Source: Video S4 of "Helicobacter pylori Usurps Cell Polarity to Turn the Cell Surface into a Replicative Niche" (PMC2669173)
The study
The authors use live-cell microscopy and cultured epithelial cells to follow individual H. pylori after they attach to host cells, and ask how the bacteria interact with the cell surface and what the injected virulence factor CagA does for them.

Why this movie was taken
It is the longer of two fluorescence recordings of living infected cells, and starts a day after initial infection. Host cells are MDCK II (dog kidney) cells stably expressing the junctional protein E-cadherin fused to RFP (red). Bacteria are H. pylori G27-MA expressing GFP (green) from a plasmid under the urease promoter. For live imaging, cells were on glass in co-culture medium containing nutrients for both cells and bacteria; non-adherent bacteria were washed off after infection. Single panel, red and green overlaid. A z-stack was taken at each time point, every 20 min, over a stated 20.7 h. The file has 55 frames, fewer than expected, so exact frame times are unsure. No clock or scale bar is visible in the first and last frames.

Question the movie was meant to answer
What happens over many hours to bacteria associated with the host cells, and where are they relative to the cell junctions?

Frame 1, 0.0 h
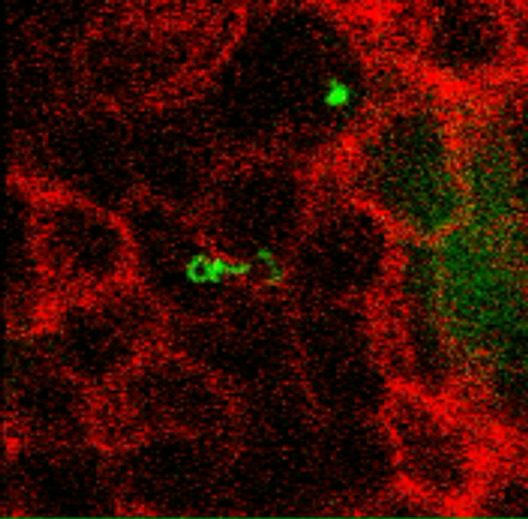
An MDCK epithelial sheet is carrying a small, established population of H. pylori a day after infection. E-cadherin-RFP links neighbouring cells along their lateral membranes and so outlines each cell. The bands are sharp around some cells but broad or faint around others, probably because lateral walls slope through the imaged depth and expression varies; one frame cannot show junction damage.

In other work, H. pylori binds the apical surface, often close to junctions, and injects CagA through its type IV secretion system, disturbing junctions and polarity. The movie asks whether attached bacteria merely persist or multiply there, and whether they stay near cell borders. Because this medium also feeds bacteria, growth alone would not prove that the host is nourishing them.

Two GFP-positive groups are present. One is a compact clump just inside a cell's border, too tight to count. The other is a looped, chain-like group along a weak E-cadherin line, probably several curved bacteria lying end to end near a contact. Their GFP shows that the urease promoter has been active, though stable GFP does not prove viability. The diffuse green haze over neighbouring cells lacks bacterial shapes and is probably autofluorescence or out-of-focus light. Without a side view, surface and intracellular bacteria cannot be distinguished.

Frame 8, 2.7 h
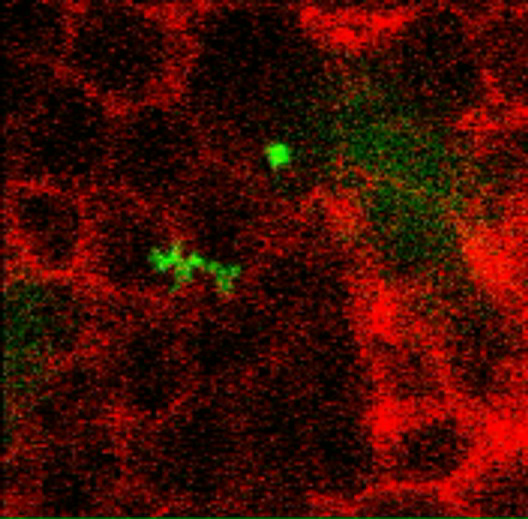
The H. pylori stay attached while the sheet beneath them shifts and their groups rearrange, and the chain-like group has probably begun to multiply. It opens from a ring plus a separate arc into a jointed, branched cluster, with the change obvious from about 1.5 h. Its GFP footprint stays about half again as large from then on, while no bacteria are seen arriving. Early division is therefore likely, although bacteria tilting into view could supply part of this gain. The compact clump shows no lasting increase.

Free swimmers would have dispersed within seconds, so adhesion is holding both groups. The chain drifts roughly with the neighbouring cell outlines, as expected of bacteria riding on a moving epithelium. The compact clump moves farther and ends closer to the chain; host-cell rearrangement or bacterial motility could explain this. It meets a bright E-cadherin corner around 0.8 h but later lies off the strong bands, so its contact with that junction is not fixed.

Bacteria and E-cadherin dim together at 1.1 h and recover by the next time point, a focus change rather than loss of either. The outlines' other sharpening and blurring also fits cells changing height or focus better than progressive junction loss.

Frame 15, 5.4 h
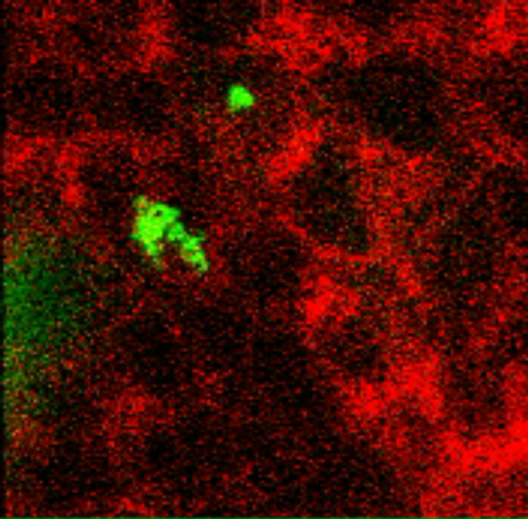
The attached H. pylori are probably now multiplying in place. The chain-like group thickens from a slender branched cluster into a dense microcolony covering roughly twice the area, while no bacteria are seen arriving. The mass first builds at one end by about 3.4 h, with a thin chain linking it to a smaller outlying part. By 4.6 h the colony is broader and reoriented, and by 5.4 h the outlying part is a thick arm folded against it. Daughters staying attached to each other or to the host would give this pattern. One doubling in a few hours is plausible for H. pylori, although tilting into focus or unseen recruitment could contribute.

The compact clump shows no comparable growth, so the two groups differ. Between 3.8 and 4.6 h it moves farther than nearby E-cadherin outlines, away from the colony, perhaps by motility or on a displaced cell.

E-cadherin turns patchier even far from bacteria, so local junction damage cannot be inferred.

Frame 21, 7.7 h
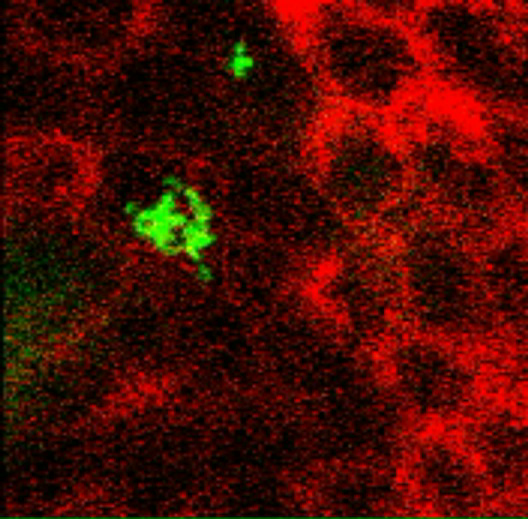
The larger H. pylori microcolony stays anchored and probably keeps growing, but proportionally more slowly than before or partly out of view. Its footprint holds steady until about 6.5 h, then rises by roughly a quarter as the bacteria spread from a dense mass with a folded arm, through a rounded clump near 6.9 h, into an open mesh of curved chains with gaps by 7.7 h. The rise remains when the gaps are left out, so loosening alone does not explain it; added daughters, or stacked bacteria spreading into one layer, could. One small outlier repeatedly appears separated at the edge from 5.8 h yet never leaves, which suggests adhesion to the host or to sister cells.

The compact clump drifts farther from the colony, mostly between 6.1 and 6.9 h. It dims, then brightens into a small cross with a protruding bacterium, so tilt or focus explains this better than death and regrowth.

E-cadherin bands recover and strengthen around cells away from the bacteria, confirming that the earlier patchiness was reversible. The colony lies where E-cadherin is weak, but that region was already weak at the start, so bacterial damage is not shown.

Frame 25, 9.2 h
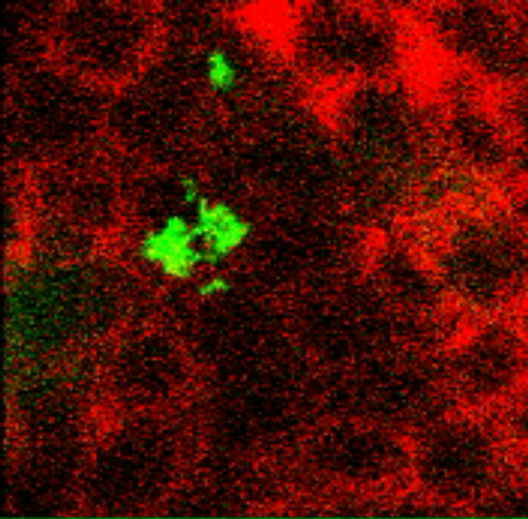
The larger H. pylori microcolony is probably still adding cells while it splits into two lobes. Its open mesh fills into denser masses, and by 9.2 h a gap opens between them, joined by a thin bridge, with a faint strand trailing from one edge. Division with daughters staying attached would explain this, although bacteria tilting into view could add to it.

The outlier separates from the colony by 8.1 h and stays just beside it through 9.2 h. Such a stable position without visible contact favours adhesion to the host over tethering to sisters. It lengthens from a dot into a curved rod, from either elongation or lying flatter.

The compact clump dims and reshapes without clear growth. It shifts the same way as the nearest E-cadherin band, while the colony and the junctions beside it shift broadly the opposite way, supporting bacteria carried by a shearing sheet. E-cadherin stays weak around the colony, with no new junctional loss evident.

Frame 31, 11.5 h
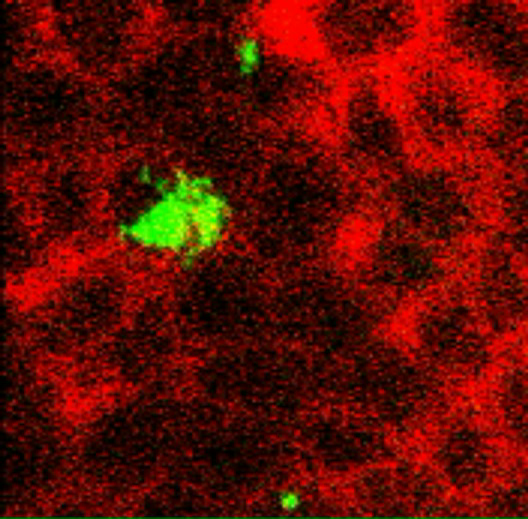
The *H. pylori* microcolony splits almost completely, then closes back into one dense, larger mass, so the two lobes were a temporary rearrangement. They stand apart at 9.6–10.0 h, are mostly rejoined by 10.3 h and are packed together by 10.7 h. The footprint grows by nearly a fifth over the interval and its GFP brightens, even though the gap is closing. Added daughters therefore probably accompany the packing or stacking. The outlier is drawn against the colony by 10.0 h and can no longer be singled out at 11.5 h, which weakens the idea that host adhesion fixed it in place. On the opposite edge, the faint strand now ends in a small ring-like spot that comes away but stays close; it is a separate group, probably bacteria at another depth.

A separate bacterium or small group enters the imaged area from 10.0 h and is fully visible by 11.1 h. It moves in the same direction as the colony, so a drifting sheet probably carried it in.

The compact clump still does not grow and stays near the same shifting E-cadherin band. E-cadherin outlines far from the colony become more continuous. Its signal overlaps one colony flank, but without depth this does not prove junctional contact.

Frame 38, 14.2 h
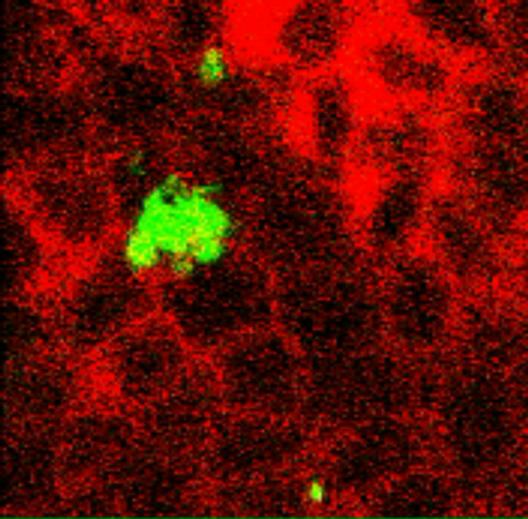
The *H. pylori* microcolony stays anchored and keeps growing. Its footprint rises by about a quarter, mostly by 13.0 h, as a ragged wedge fills into a broad, dense mass with rounded lobes along one edge. Its GFP also brightens, which suits retained daughters; spreading of stacked bacteria could contribute. The faint spot that came away earlier stays just outside the colony throughout. It lies on the side opposite the outlier that merged, so it is a different bacterium or small group.

The sheet keeps rearranging around it. The compact clump moves with its strong E-cadherin band, the newer arrival drifts the opposite way, and E-cadherin bands on the far side slide past the colony. This suggests local swirling, as in other epithelial monolayers (PMC7075903), with bacteria riding on the cells. Neither small group clearly multiplies.

Thin E-cadherin outlines appear beside the colony from about 13.0 h, and by 14.2 h one reaches its edge. Junctions therefore persist there despite weak signal, and the colony probably lies at or near one, though its depth remains unknown.

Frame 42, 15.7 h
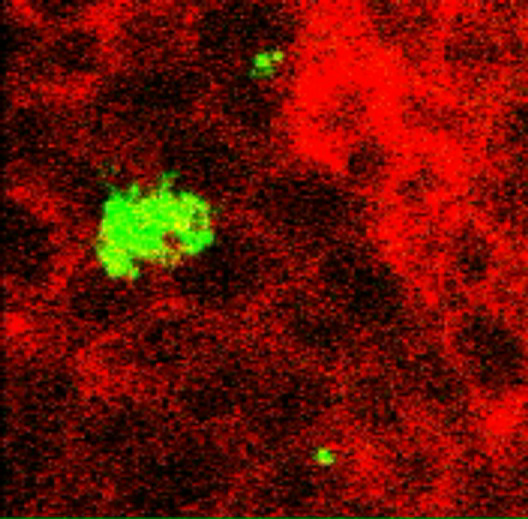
The *H. pylori* microcolony stays attached and probably gains cells while loosening locally. Its footprint grows by a little over a fifth, even with internal gaps left out, so opening alone does not explain the gain. A gap is prominent near one edge by 14.9 h and persists, while curved strands, probably individual bacteria or short chains, project from the opposite side. The faint spot persists there, close to these strands, and may be one of the same loosely held bacteria at another depth.

The sheet is still shearing. The colony barely moves until 14.9 h, then drifts away from the strong E-cadherin region, while the compact clump follows that region in the opposite direction. The clump resolves into a main body and a small separate spot by 15.3 h; division, or neighbours pivoting apart, could explain this. The newer arrival reorients without multiplying.

In the strong E-cadherin region, a dark cell interior rotates and shrinks as the bands merge, probably because cells narrow or tilt. The thin outlines beside the colony blur by 14.9 h, but given their earlier fading and recovery, this does not show junction loss.

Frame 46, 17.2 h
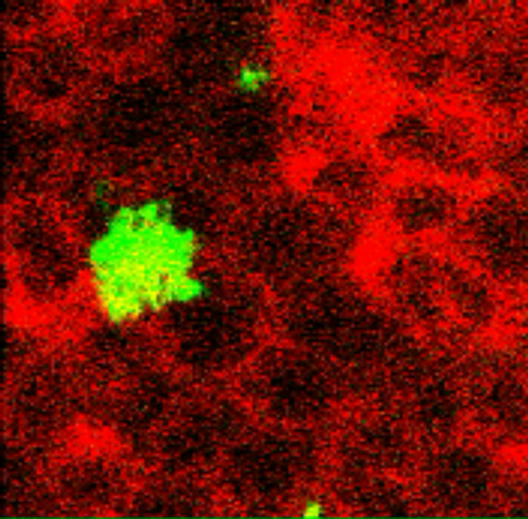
The *H. pylori* microcolony packs back into a dense mass while still expanding, so the gap seen since 14.9 h was reversible loosening. The gap shrinks by 16.1 h and is nearly filled by 16.9 h. The colony becomes slightly narrower one way and longer the other, and its footprint still grows by nearly a fifth. Repacking alone would shrink a colony that is losing gaps, so added daughters are probable, although spreading of stacked bacteria could help. The faint spot moves along beside it.

From 16.1 h, the colony and newer arrival travel the same way; the compact clump follows more slowly, without clear growth. This replaces their earlier opposing drift. Unequal speeds fit bacteria riding on a shearing sheet, although stage drift could add a shared component. The arrival is partly cut off at the field edge by 17.2 h, which is not detachment.

The strong E-cadherin region breaks into patches around reopened dark cell interiors, so its merging was reversible. A broad E-cadherin band strengthens by 16.9 h and meets one colony flank by 17.2 h. This supports proximity to a cell border and shows no local junction loss, but depth remains unresolved.

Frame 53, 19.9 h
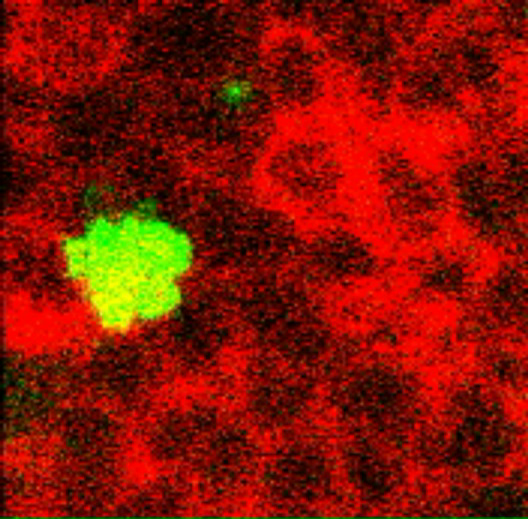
The *H. pylori* microcolony remains attached and probably keeps growing. It widens while shortening until 18.4 h, mainly repacking, then lengthens into a fuller, rounded mass whose footprint is nearly a fifth larger by 19.9 h. The faint curved strands along the edge beside the detached spot persist and become more evident from 19.2 h, perhaps daughters or existing bacteria lying at another depth.

The colony and compact clump drift the same way until 18.0 h, then partly backtrack and fluctuate, so shared sheet or stage movement explains some of their travel. The newer arrival leaves at the field edge, briefly returns at 19.2 h and leaves again, supporting displacement over detachment. Another small GFP spot shows at the opposite corner of the field at 19.2–19.6 h and is gone by 19.9 h, too far away to feed the colony. The clump dims and brightens without growing, so multiplication differs between groups.

E-cadherin patches reconnect into broad bands around dark cell interiors by 19.2 h, and a strong band still meets the colony's flank at 19.9 h. Neighbouring cells thus retain E-cadherin beside a large colony, although this cannot establish that their junctions are functionally intact.

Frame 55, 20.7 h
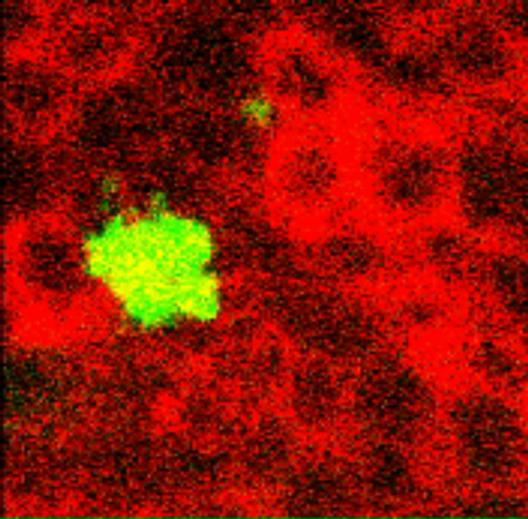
The *H. pylori* microcolony ends the recording attached, dense and still reshaping. A cleft opens along one edge by 20.3 h, then its neighbouring lobe juts outward by 20.7 h, so bacteria are repacking. The footprint gains under a tenth, too little in so short an interval to separate growth from reshaping and haze. Faint strands persist beside the detached spot, probably bacteria at another depth.

The colony travels with the E-cadherin band on its flank, which now curves around a dark cell interior and still meets the bacteria, supporting carriage by host cells. The compact clump moves the same way to the edge of the strong E-cadherin region, whose ring-like outlines shift less, so local shear or bacterial motility contributes.

Over the whole movie, one slender chain became a colony with about fourteen times its starting footprint without visible arrivals, best explained by multiplication of attached bacteria with daughters retained, while the compact clump did not grow. Area is only a proxy, since stacking hides cells. The colony lies beside E-cadherin-bearing borders at the end, but neither junctional attachment, junction damage, host feeding nor any CagA role is shown here.

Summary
*H. pylori* attach to an MDCK epithelium, and where growth is possible, their daughters can remain together as a microcolony while the host sheet moves beneath them. At 0 h, GFP-expressing bacteria form a slender chain along a weak E-cadherin line and a separate compact clump. The chain branches and probably begins to multiply by 2.7 h, thickens by 5.4 h and forms an open mesh by 7.7 h. It splits into two lobes at 9.6–10.0 h, rejoins by 10.7 h, then alternately loosens and repacks while still enlarging, to a large mass by 17.2–20.7 h. Its footprint grows about fourteenfold without visible arrivals, so division with daughters retained is the best explanation, although stacking and saturated signal prevent counting. The footprint doubles in about 3 h at first and in 7–9 h late on, yet the area added per hour roughly doubles, so enlargement never clearly stops. The compact clump never clearly grows. A small group carried in around 10 h also fails to multiply visibly.

Meanwhile the sheet shears, and its E-cadherin outlines fade, merge and recover. Bacteria drift with nearby cells, as expected if host cells carry them. All times are approximate.

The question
The movie answers this partly. It clearly shows attached bacteria persisting for the whole recording, and strongly supports one group multiplying into a microcolony (0, 5.4, 7.7, 11.5 and 17.2–20.7 h). Individual divisions are not resolved. In the study's unlabelled recording, two tracked bacteria over MDCK junctions become about seven in 6.75 h, a pace close to this colony's early expansion.

Position relative to junctions is less certain. The founding chain lies along a weak E-cadherin line at 0 h, thin outlines reach the colony by 14.2 h, and a strong band meets its flank at 17.2–20.7 h. The colony is therefore probably at or near cell borders. However, E-cadherin around its whole perimeter is no stronger than in the sheet generally, so this movie alone does not show a preference for junctions. Without side views, apical, junctional and intracellular positions cannot be separated; other work on polarized MDCK layers places such microcolonies on the apical surface (PMC3093365). Junction damage, host feeding and CagA's role are untested here.

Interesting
1. Attached groups differ in growth: the colony expands while the compact clump stays small and often dim (0–20.7 h). Local niche, bacterial state or viability could differ. The difference is fairly sure, its cause unknown. Viability dyes, a division reporter and many tracked founders with z-reconstruction would test this.

2. The colony opens gaps and reseals without obvious dispersal (7.7–11.5 h and 14.9–17.2 h). One outlier rejoins it by 11.5 h, while a different faint spot comes away from the opposite edge and stays close to the end. Bacteria may bind one another, or be held by host adhesion while the sheet deforms. Reshaping is fairly sure, cohesion only probable. Adhesin or motility mutants, and the same strain on inert or immobile surfaces, could separate these.

3. E-cadherin-RFP signal rises across the whole field, cell interiors included, so outlines lose contrast. This is gradual and not centred on the bacteria; reporter accumulation, cell height, focus or background could cause it. Within the colony the overlap is strongest on the half facing the flank band (17.2–19.9 h) and does not follow GFP brightness there, so spectral overlap alone is unlikely. Band and bacteria may simply lie at different heights; host membrane gathering around the bacteria is a low-confidence guess. Side views, GFP-only controls, a neutral membrane marker and uninfected sheets would test it.

